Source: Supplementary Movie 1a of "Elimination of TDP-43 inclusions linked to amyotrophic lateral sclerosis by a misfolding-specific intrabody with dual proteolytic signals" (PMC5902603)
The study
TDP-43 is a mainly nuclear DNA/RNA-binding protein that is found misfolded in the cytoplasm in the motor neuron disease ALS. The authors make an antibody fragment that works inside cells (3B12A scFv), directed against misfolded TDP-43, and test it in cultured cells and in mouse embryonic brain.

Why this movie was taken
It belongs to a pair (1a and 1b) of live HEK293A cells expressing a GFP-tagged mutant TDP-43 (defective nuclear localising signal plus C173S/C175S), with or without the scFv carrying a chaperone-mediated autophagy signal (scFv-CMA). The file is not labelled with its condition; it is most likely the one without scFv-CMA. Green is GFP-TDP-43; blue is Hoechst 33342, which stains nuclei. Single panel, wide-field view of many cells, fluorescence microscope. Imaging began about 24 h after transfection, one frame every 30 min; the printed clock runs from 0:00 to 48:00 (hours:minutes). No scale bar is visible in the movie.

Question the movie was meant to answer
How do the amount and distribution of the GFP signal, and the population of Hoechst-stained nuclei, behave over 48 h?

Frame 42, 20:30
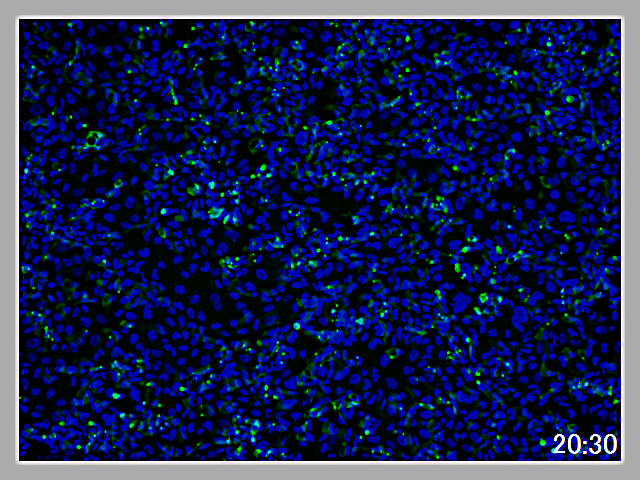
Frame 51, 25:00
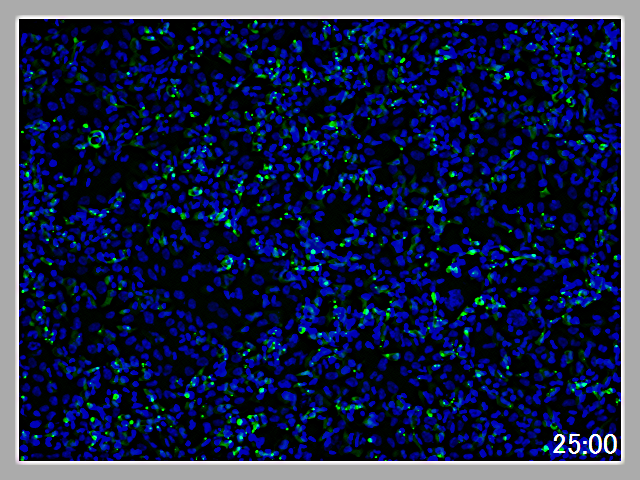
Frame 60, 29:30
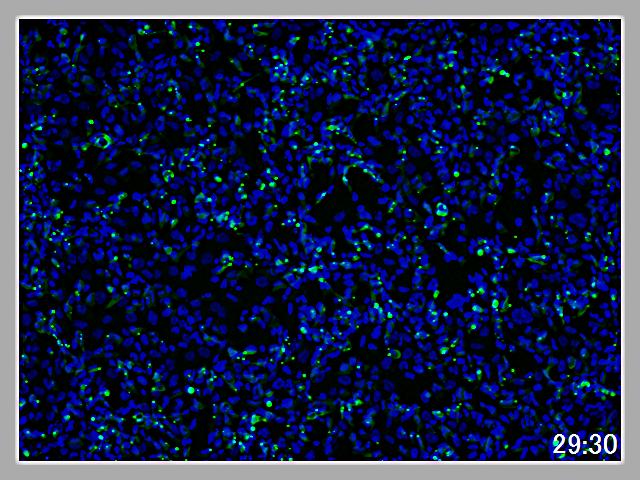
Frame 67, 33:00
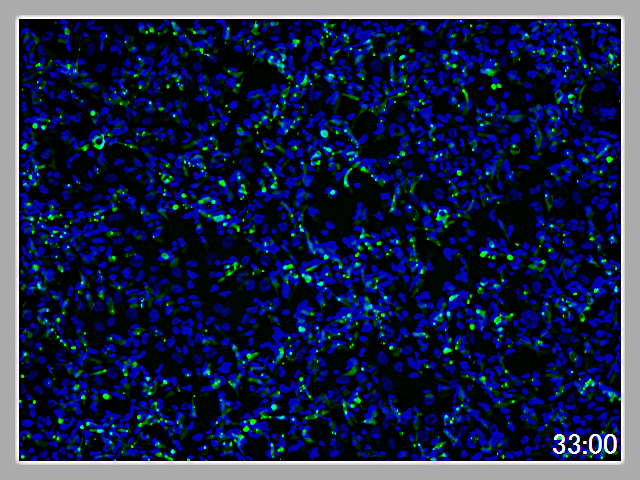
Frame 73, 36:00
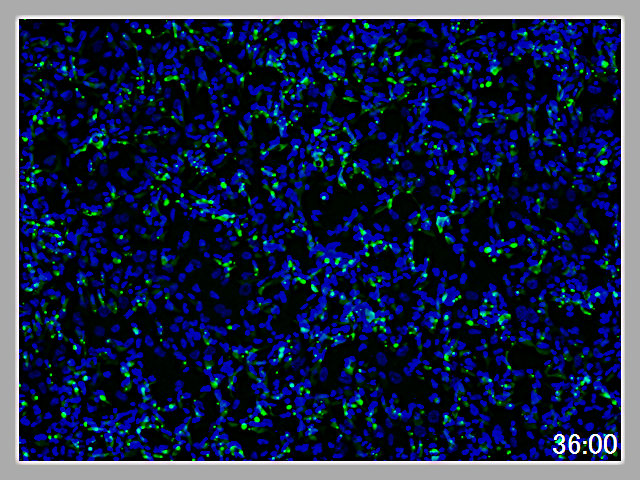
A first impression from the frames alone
The near-confluent layer opens holes and pulls into cords that thin and break, like active dewetting. Seen: gaps that had filled by 6:00 reopen from about 8:30 and are established by 20:30. They broaden to about 33:00, and between 41:30 and 44:30 cords break and recoil while some ground is re-covered. Known: epithelial sheets can retract from their substrate when contractility and cell-cell adhesion outweigh cell-substrate adhesion. Inference: a layer with only a minority of strongly expressing cells may cross such a threshold collectively, so toxicity would appear as mechanical failure of the sheet and not only as single-cell death. The paired movie 1b stays nearly intact, but it starts denser and with fewer expressing cells.

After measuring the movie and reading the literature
Cell layer thins into short-lived gaps
In one field of cells making a misfolding-prone disease protein, about a quarter of the cells are lost and gaps appear, but most gaps shift, shrink or refill within six hours instead of steadily widening as a peeling sheet would.

What could not be tested comes first: tension, adhesion, death and the role of TDP-43 itself are all invisible here, with no membrane label, death dye or GFP-only well. The statement below concerns one field of one movie.

The gaps the first reader saw are real. Nuclei fall from about 2430 at 6:00 to 1800 at 45:00, and ground more than 6 px from nuclear stain rises from 0.1% to 9.5%. There are no splices and drift is small. Movie 1b stays almost closed, but it begins about 40% denser with less GFP, so it is not a matched control.

Active dewetting predicts that an existing hole keeps widening. Of 206 hole observations followed for 6 h, 144 were smaller at the end and 40 larger; among the 30 largest, 3 grew. That selection favours shrinkage, so two further tests were run. Holes chosen at mid-window show a small net outward movement of their rims, in 169 of 268 (+0.61 +/- 0.14 px per 6 h), which counts for some opening by movement. But nearly all of it precedes the moment of choice, and from 3 h after it the movement is -0.31 +/- 0.16 px (85 of 196 outward). Holes open and then stop or refill. Gap positions at 20:30 and 44:30 correlate at only 0.11, and initial gaps do not reopen in place. The named cord-breaking interval is no faster than its neighbours, and the abrupt hole at upper right appears when a giant pale nucleus vanishes.

I first took the motion share of gap growth (2.0 of 3.3 points) as evidence that survivors clump. Repeated simulations of uniform loss with random walking give a similar share, so I withdraw that. What remains unexplained by uniform thinning is late: at 45:00 wide gaps occupy 1.33% against 0.41 +/- 0.14% for random placement, and GFP correlates with nuclear density at about 0.45. Clustered loss alone could produce the gap excess; clumping or poorer spreading remains possible. Hoechst and light stress may contribute.

The paper already shows the pattern: Fig. 5a pictures holes and GFP-rich cords, stronger than here, and Fig. 5d plots cell loss, both read as toxicity. No supplementary legend addresses it. Published wetting, hole-forming and rupture work describes directed retreat or growing holes, which these gaps mostly lack. The finding is best called ordinary toxicity-related thinning, with dewetting unsupported but not strictly excluded.

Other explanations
1. Active dewetting, about 10%. For: mid-selected rims move outward in 169 of 268, +0.61 +/- 0.14 px per 6 h; late excess gap area; arched GFP-bright cells on rims. Against: 40 of 206 holes larger after 6 h, 3 of 30 large ones; lagged movement -0.31 +/- 0.16 px; no recoil peak. Decisive tests (laser cuts, traction, blebbistatin) cannot be run here.
2. Active clumping or lost spreading of survivors, about 15%. For: GFP-density correlation, late motion term. Against: overall motion share matched by random-walk simulation; clustered loss suffices.
3. Hoechst/near-UV stress as a contributor, not excluded. For: PMC11468280 reports dose-dependent harm; no dye dose in the Methods passage. Against: 1b (presumed same light) loses about 10%.
4. Starting density (2424 vs 3383 peaks) as modifier, not excluded.
5. Display artefact: contributes to apparent emptiness, cannot explain falling counts.

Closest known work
Nearest: PMC5902603 (source, opened in passages). Same experiment; holes and cords pictured in Fig. 5a, loss plotted in Fig. 5d. Left as new: only the measurement that individual gaps are mostly transient.
PMC8786814 (opened in passages): wetting-dewetting theory, contractility against traction. Differs: cohesive clusters, no cell loss, directed edge retraction.
PMC13469578 (opened in passages): spontaneous, growing holes in simulated confluent layers. Differs: no cell loss.
PMC11525174 (opened in passages): stretch or calyculin ruptures MDCK sheets, holes grow and merge. Differs: raised tension, growing cracks.
PMC11468280 (opened in passages): Hoechst dose limits for live imaging.
PMC11908352 (queried, no match). PMC5036055, PMC10299809 not opened; search openings only.

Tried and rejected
Backward-selected retraction (+2.3 px) rejected as selection; forward selection turned out to carry the opposite bias, so mid-selected and lagged tests were added, which disagree in sign but are both under 1 px per 6 h. The claim that motion exceeded simulated thinning was withdrawn after repeats. Early GFP or early sparseness predicting late gaps: r -0.16 to 0.12. Recoil search: no peak; matches are weak (r about 0.5) and a small snapping strand could be missed. Simulations lack cell repulsion and division. Nuclear linking is approximate (91.5% linked in Movie 1a, median step about 2 px).

